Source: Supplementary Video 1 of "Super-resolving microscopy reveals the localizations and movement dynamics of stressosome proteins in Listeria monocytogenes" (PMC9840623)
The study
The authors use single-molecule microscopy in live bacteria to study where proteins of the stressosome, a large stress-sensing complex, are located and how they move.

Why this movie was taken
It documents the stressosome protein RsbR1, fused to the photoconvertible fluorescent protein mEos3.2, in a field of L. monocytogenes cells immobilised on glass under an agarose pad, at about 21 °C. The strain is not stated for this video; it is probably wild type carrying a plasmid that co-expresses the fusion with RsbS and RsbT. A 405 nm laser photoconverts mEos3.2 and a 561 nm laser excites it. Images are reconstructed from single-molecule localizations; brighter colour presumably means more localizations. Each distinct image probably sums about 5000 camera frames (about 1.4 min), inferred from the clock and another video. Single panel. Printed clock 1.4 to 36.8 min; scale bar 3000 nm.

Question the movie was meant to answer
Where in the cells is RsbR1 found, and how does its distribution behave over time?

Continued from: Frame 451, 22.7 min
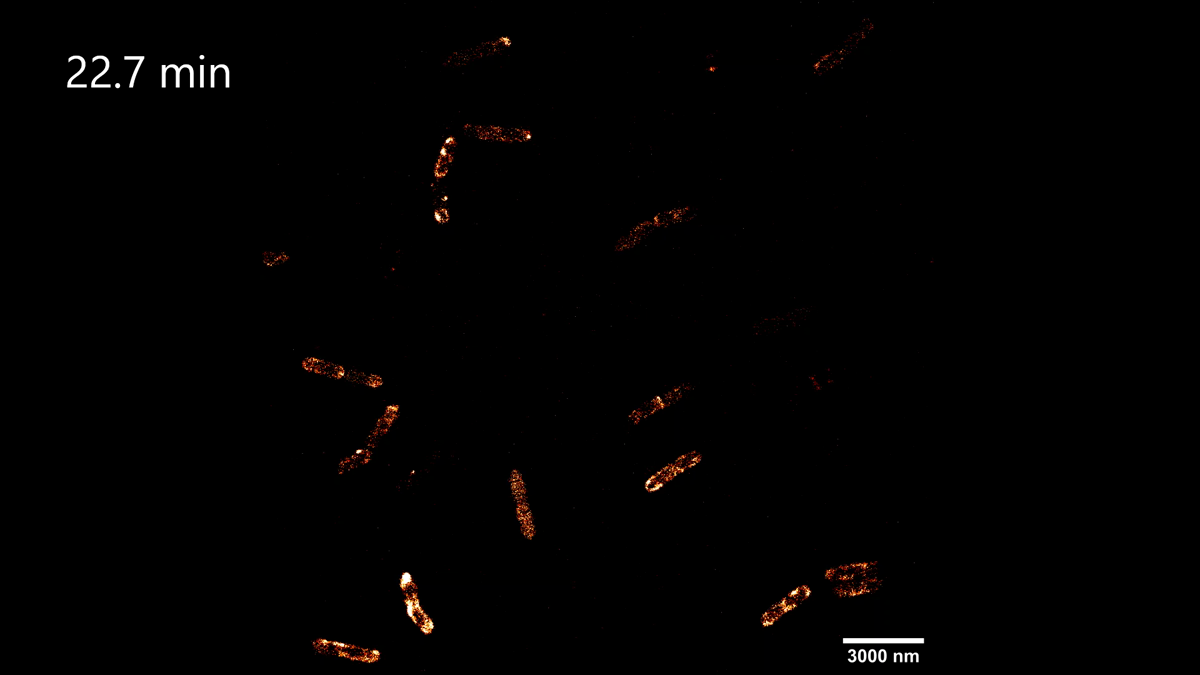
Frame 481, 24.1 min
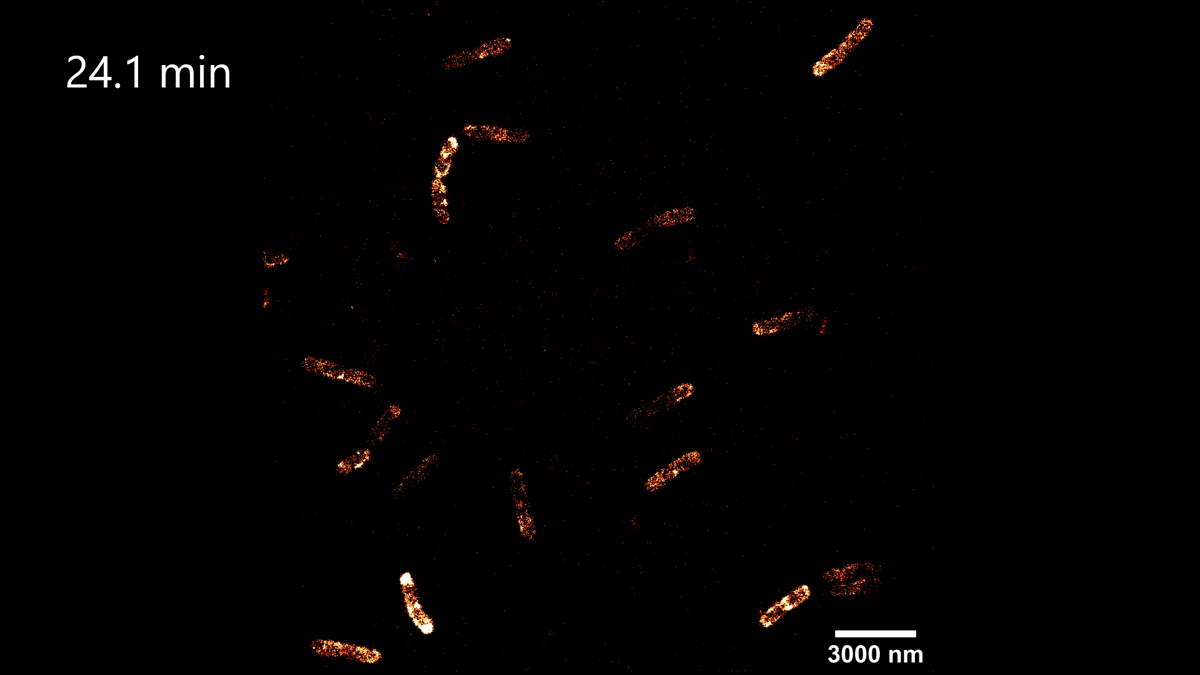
RsbR1's outlines in single cells do not last from image to image, but the bias toward cell edges does. The rod that showed a polar arc and labelled sides at 22.7 min now has RsbR1 across most of its width, and the lower sister's ring-like patch gives way to labelling along nearly its whole body. Yet detections across the field remain about 1.7 times denser near edges than in cores, and the images so far, taken together, show a rim along both sides of most rods. A single outlined cell is thus probably a favourable sample of a lasting distribution, not a brief membrane-near state. A new outline, around one pole of a rod that has thinned elsewhere, fits that.

Detections in cells rise by about 45%, most strongly in the upper-right rod and in one that had almost vanished, while a barely marked cell becomes visible. Sparse detections outside cells rise about fivefold, so changed focus or detection probably contributes more than new synthesis. Both compact polar spots in the two uppermost rods have faded, again arguing against stable assemblies there. The curved cell keeps dense poles, while its hollow partly fills.

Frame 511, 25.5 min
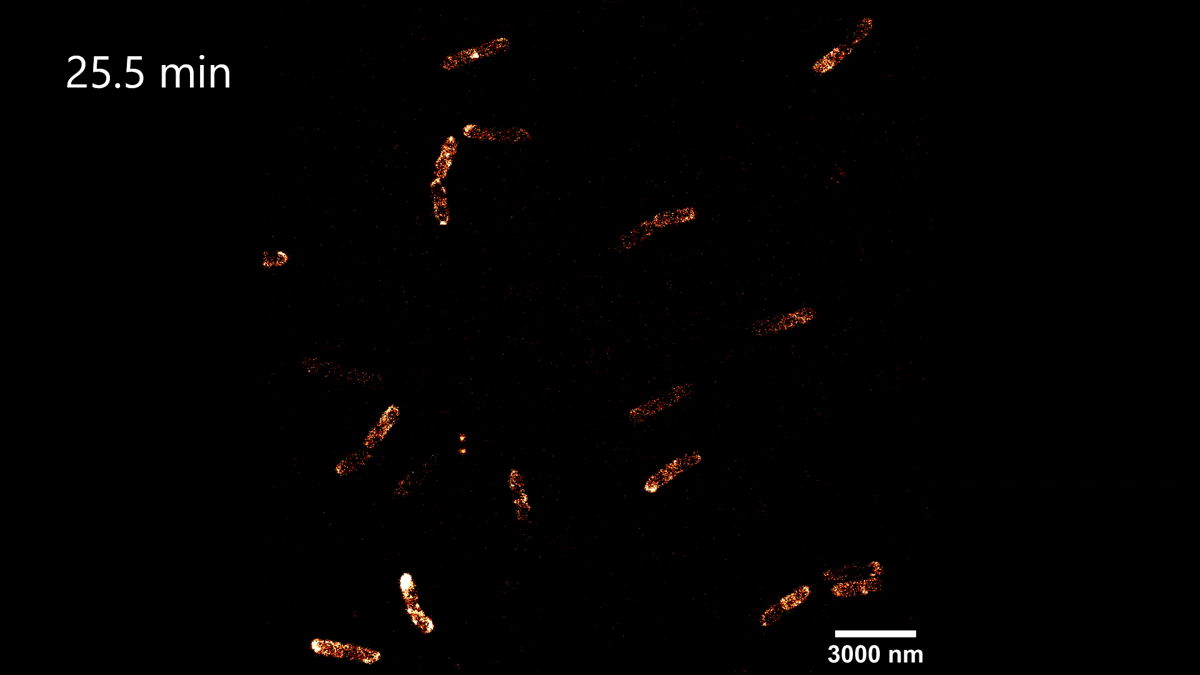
RsbR1 keeps switching which half of a rod yields most detections, and one rod now gives strong evidence for a barrier. Its lower segment was dense and its upper one sparse at 24.1 min; now the upper is filled and the lower thin, with the change falling at the same cleft that has marked this rod since 4.3 min. Two attached sisters, each with its own RsbR1 pool, explain this better than tilt, which would not keep the boundary in place.

The polar outline I noted at 24.1 min is gone, its rod now evenly labelled along both halves, and a new arc rims the pole of the small cell at the left edge. Edges remain about 1.7 times denser than cores across the field, so the arcs come and go with sampling while the peripheral bias stays. The bottom-left rod now resembles the curved cell, with RsbR1 enriched at both poles, but the curved cell's lower pole has weakened.

Compact foci appear at the lower sister's outer pole and near mid-length in the top rod, but two similar spots lie outside cells, so docking is unproven. The long rod at left nearly vanishes, probably through focus or sampling.

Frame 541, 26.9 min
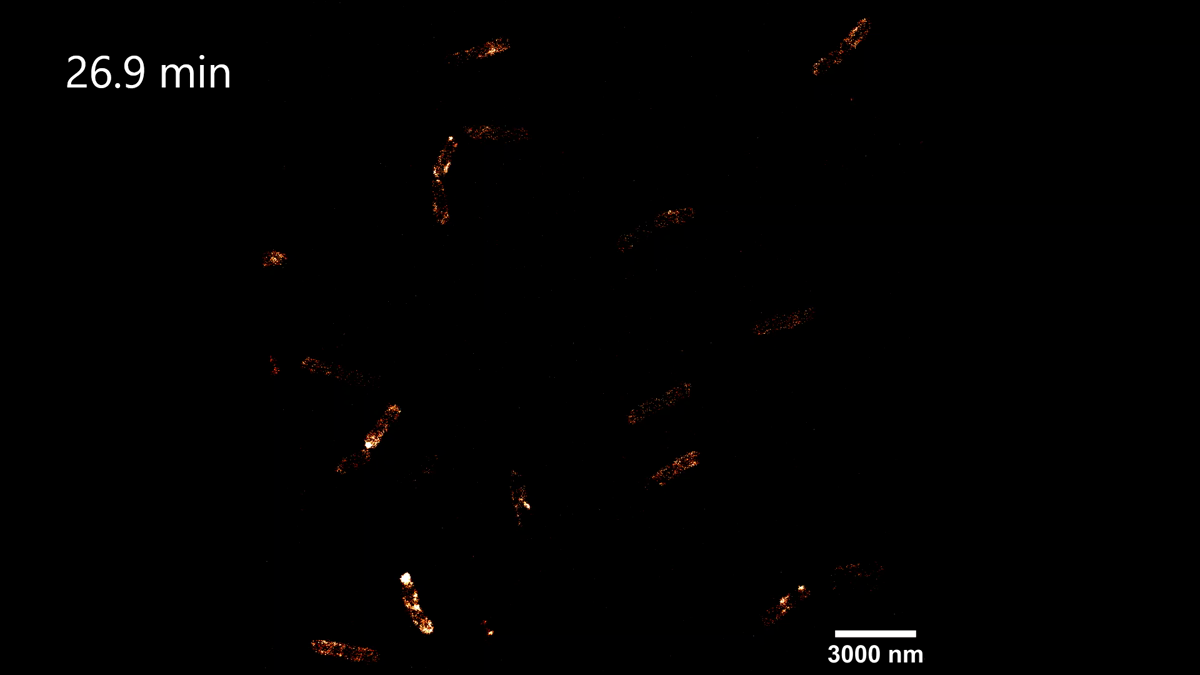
RsbR1 detections fall together across most of the field, more sharply than before: the cells lose about 55% in one step, including both parallel cells, and the sparse detections outside cells drop even more. Most cells keep their outline but are thinly marked, so a drop in photoconversion or detection, a focus change, or depletion of convertible mEos3.2 is likelier than RsbR1 loss or stressosome disassembly. Earlier swings were mostly uncoordinated between cells, so this one has a different, shared cause.

Against this thinner pool, compact RsbR1 patches stand out. One lies where the filled and thin segments of the probable two-cell rod meet, perhaps in nucleoid-poor cytoplasm beside the septum; two more appear in the lower-right rod. They could be slow stressosome clusters, but a new spot outside cells keeps blinking single molecules plausible. The foci at the lower sister's outer pole and the arc in the small left cell are gone.

The two-cell rod falls least of the well-labelled cells. The curved cell does not escape: its body thins to among its lowest levels, while its upper pole stays dense and its lower pole remains moderately enriched, with patches between. What it retains is the polar pattern, not the total.

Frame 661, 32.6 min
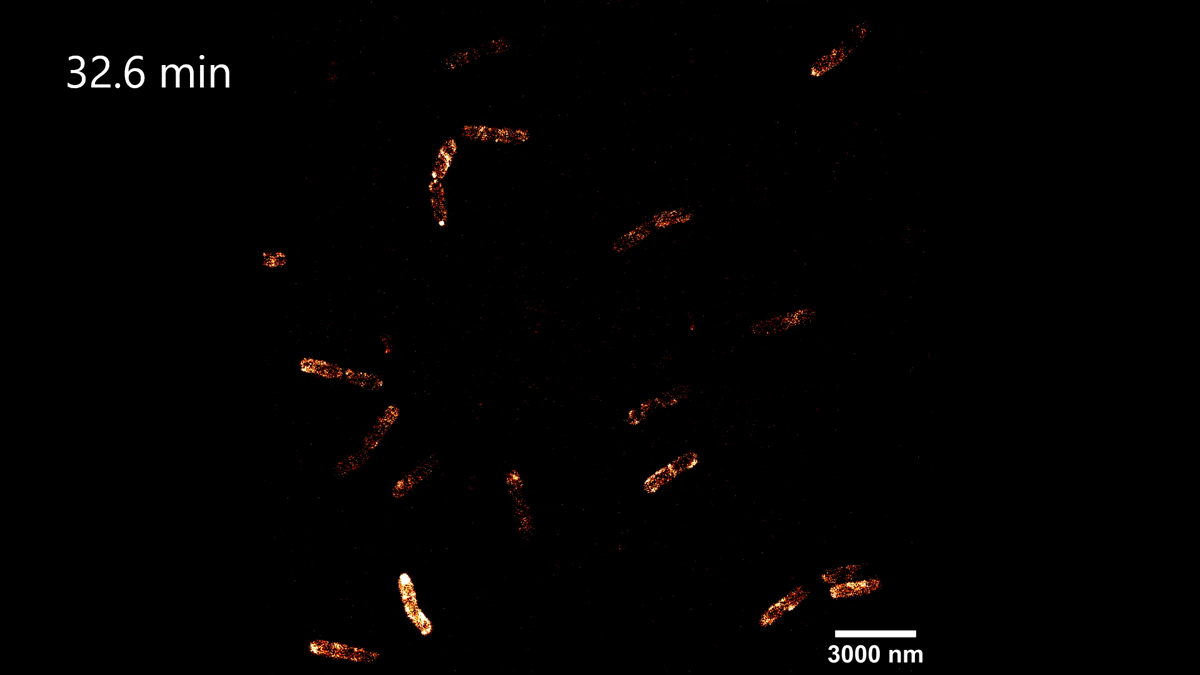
RsbR1 is again detected along most of the cells, and both parallel cells are filled, so the decline at 26.9 min was not depletion of the convertible mEos3.2 pool or lasting RsbR1 loss. Cells recover at different times, some fading again in between. Faint detections outside cells also increase about fivefold, so stronger photoconversion or changed detection probably contributes more than new RsbR1.

The compact patches did not last: those in the lower-right rod were gone within 1.4 min, and the one in the probable two-cell rod shrank and then dispersed. A focus has reappeared at the lower sister's outer pole, perhaps a site stressosomes revisit, but bright transient spots outside cells keep this uncertain.

The long rod at left shows two filled segments, each about 1.5 µm, with a narrow gap between them at the place where its labelling has repeatedly switched, as expected for sisters separated by a septum. Another rod has RsbR1 along its sides and poles and across mid-length, consistent with exclusion from two nucleoids or membrane proximity. The curved cell keeps its upper pole dense, but its lower pole dimmed at 31.2 min and is now no denser than the cytoplasm beside it, which has filled.

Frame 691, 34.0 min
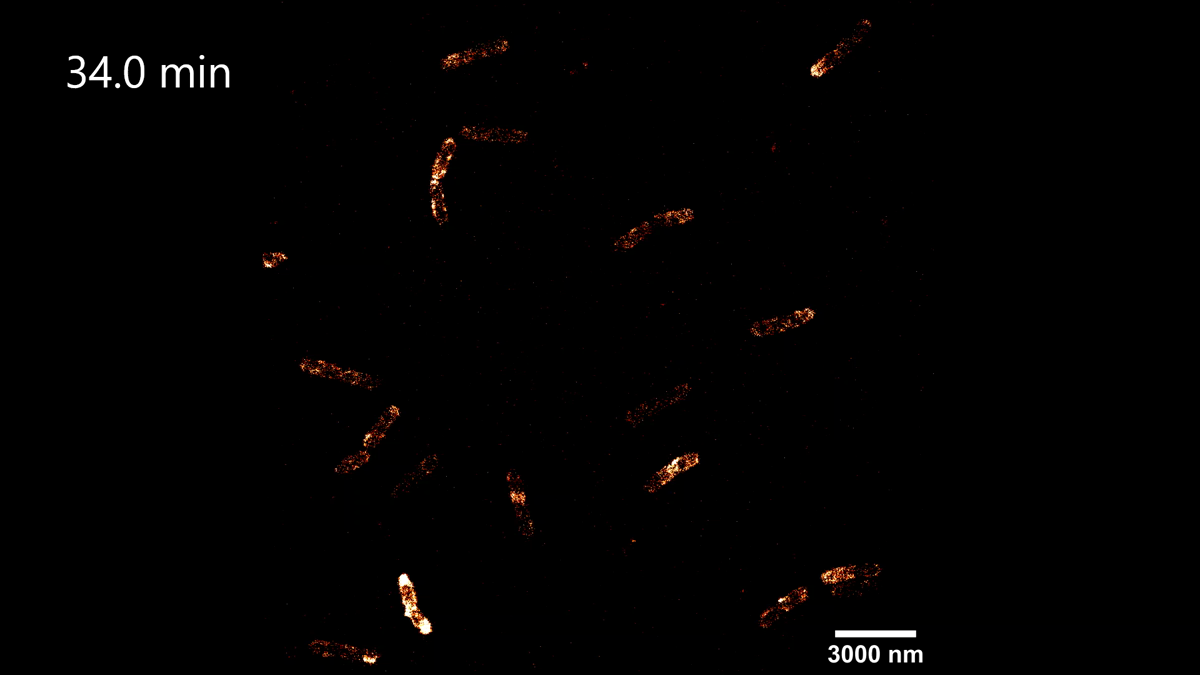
RsbR1 detections again regroup within individual cells rather than across the field. The two parallel cells swap: the upper gains strongly, mostly in one half, while the lower nearly vanishes. Because neighbours under the same conditions change oppositely, local focus or sampling of different mEos3.2 molecules is likelier than a shared stress response.

Several cells concentrate RsbR1 in new places. The central-right rod, outlined and filled before, now has a dense patch near mid-length beside a small hollow, the bottom-left rod a focus at its formerly thin pole, and another rod a band partway along its length. These could be slow stressosome clusters in nucleoid-poor cytoplasm, but the focus at the lower sister's outer pole has gone again.

The gap in the left rod is less distinct in this sparse image, but it has returned at the same place too often for this to count against a septum; a neighbouring rod again shows its narrow waist. The curved cell has both poles dense again, with its interior sparser. The upper-right rod keeps its dense pole for a third consecutive image, so RsbR1 enrichment can outlast a single sample, perhaps as slow or confined assemblies.

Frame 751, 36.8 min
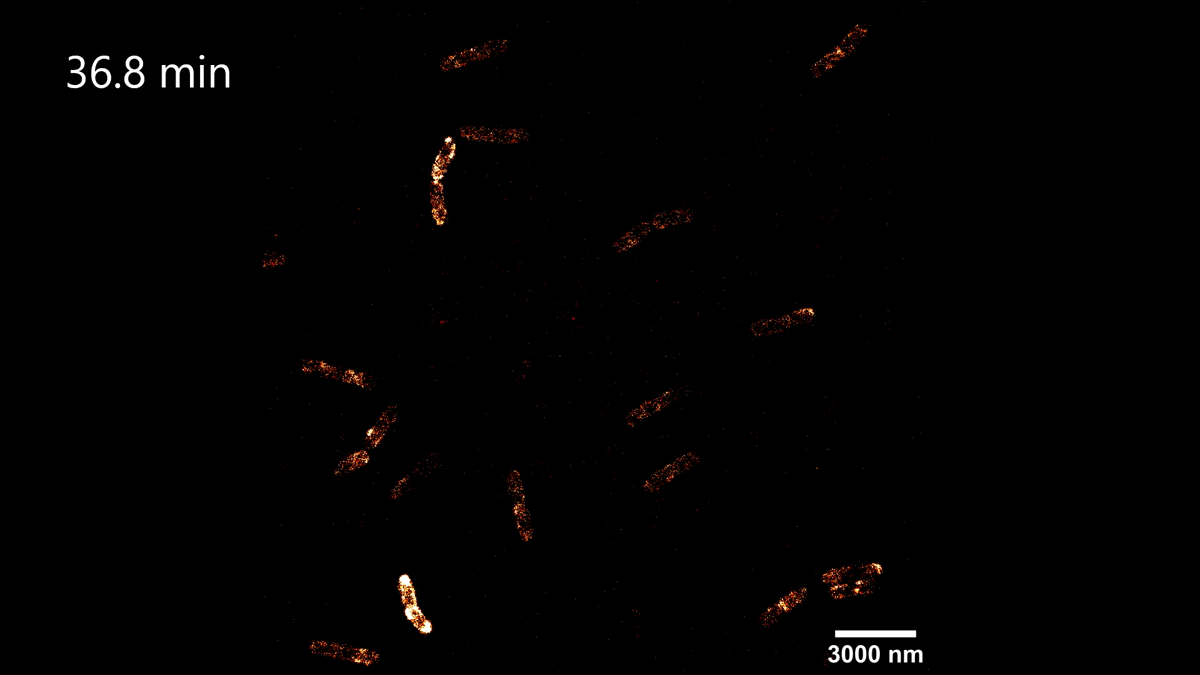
RsbR1's local concentrations mostly disperse within one or two images, so the patches I suggested might be slow clusters were short-lived at best. The central-right rod's dense patch shrinks and then gives way to thin, even labelling. The rod above it gains and loses a compact mid-length focus, and the bottom-left rod briefly has RsbR1 at both poles before evening out. The upper-right rod's dense pole, which lasted four images from 31.2 to 35.4 min, has gone too. Moving stressosomes that pause briefly would fit, but so would sampling of blinking mEos3.2.

The parallel cells are now more nearly equal. The waisted rod at left now has its filled half below the waist rather than above, favouring two cells with separate pools.

The curved cell still has dense poles, the lower less so, and another dense patch near its waist, probably slow assemblies in nucleoid-poor cytoplasm. Over the whole movie, hot patches come and go while the underlying map stays put: images half an hour apart resemble each other almost as much as consecutive ones. That map is densest along the cell edge, about 1.6 times the core, and breaks at fixed clefts between sisters. RsbR1 therefore probably lies partly near the membrane or around the nucleoid; stable docking is not demonstrated.

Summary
RsbR1 is a scaffold and putative sensor of the stressosome. From other work, this complex holds the kinase RsbT until stress releases it and leads to SigB activation (PMC6614362). The movie tracks RsbR1 location, not signalling, and no stress was evidently applied.

From image to image RsbR1 looks restless. One-ended biases at 1.4 min reverse by 4.3 and 5.7 min, sparse rods can become marked from pole to pole (8.5 min), and most patches vanish within one or two images. Detections also swing in total, falling about 30% at 9.9 min and 55% at 26.9 min and recovering by 32.6 min, so lasting RsbR1 loss is unlikely.

Taken together, the images show something steadier. RsbR1 is denser along the cell edge than in the core in every image, and many rods about 3 µm long have a cleft, notch or band at a fixed place near mid-length. The curved cell keeps its upper pole dense throughout, while its lower pole weakens several times, as at 18.4, 25.5 and 31.2 min. Fresh sampling of blinking mEos3.2 from a nearly stable distribution probably explains most of the apparent redistribution.

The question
Largely answered for location. RsbR1 is found along the whole cell body, about 1.6 times denser near the edge than in the core, where an evenly filled rod would be denser in the core. The bias is present at 1.4, 22.7 and 36.8 min. Extra density appears at some poles and beside division sites.

Over time, the overall pattern barely changes: images half an hour apart are almost as alike as consecutive ones, with only slight carry-over of individual patches. How single RsbR1 molecules move is not resolved, and free RsbR1 cannot be told from stressosomes. The edge bias could mean membrane association or exclusion from the nucleoid. Fractionation found most Listeria RsbR1 in the cytosol (PMC7705745), and Bacillus RsbR foci lie around the nucleoid (PMC8115616), so docking remains undecided. Single-molecule tracks with membrane and DNA labels would be needed.

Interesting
1. RsbR1's edge enrichment is easy to miss in one image, although single cells such as the central-right rod at 22.7 and 32.6 min show it. Confidence is high that it exists in this field and low about its cause. It was not as clear in the study's other RsbR1 field, and the early images of the related RsbL were flatter. Three-dimensional localization with membrane and DNA labels, with and without Prli42, would separate docking from nucleoid exclusion.

2. Roughly 3 µm rods change detections by halves, as in the left rod at 11.3 and 21.3 min and the two-segment rod at 24.1 and 25.5 min. Wild-type Listeria cells have a median length near 1.9 µm (PMC6686043), and the boundary stays put, so attached sisters with separate RsbR1 pools are likely. Confidence is high for the rods with deep clefts and moderate for those with a shallow notch. A membrane stain with photobleaching of one half would test exchange.

3. The curved cell keeps a dense upper pole in all 26 images, and the upper-right rod holds a dense pole from 31.2 to 35.4 min. Slow or large RsbR1 assemblies may collect in nucleoid-poor cytoplasm, perhaps through high plasmid expression or aggregation. The persistence is clear but the cause is not. Tracking with a DNA stain, at native expression and in strains lacking RsbS, would test this.

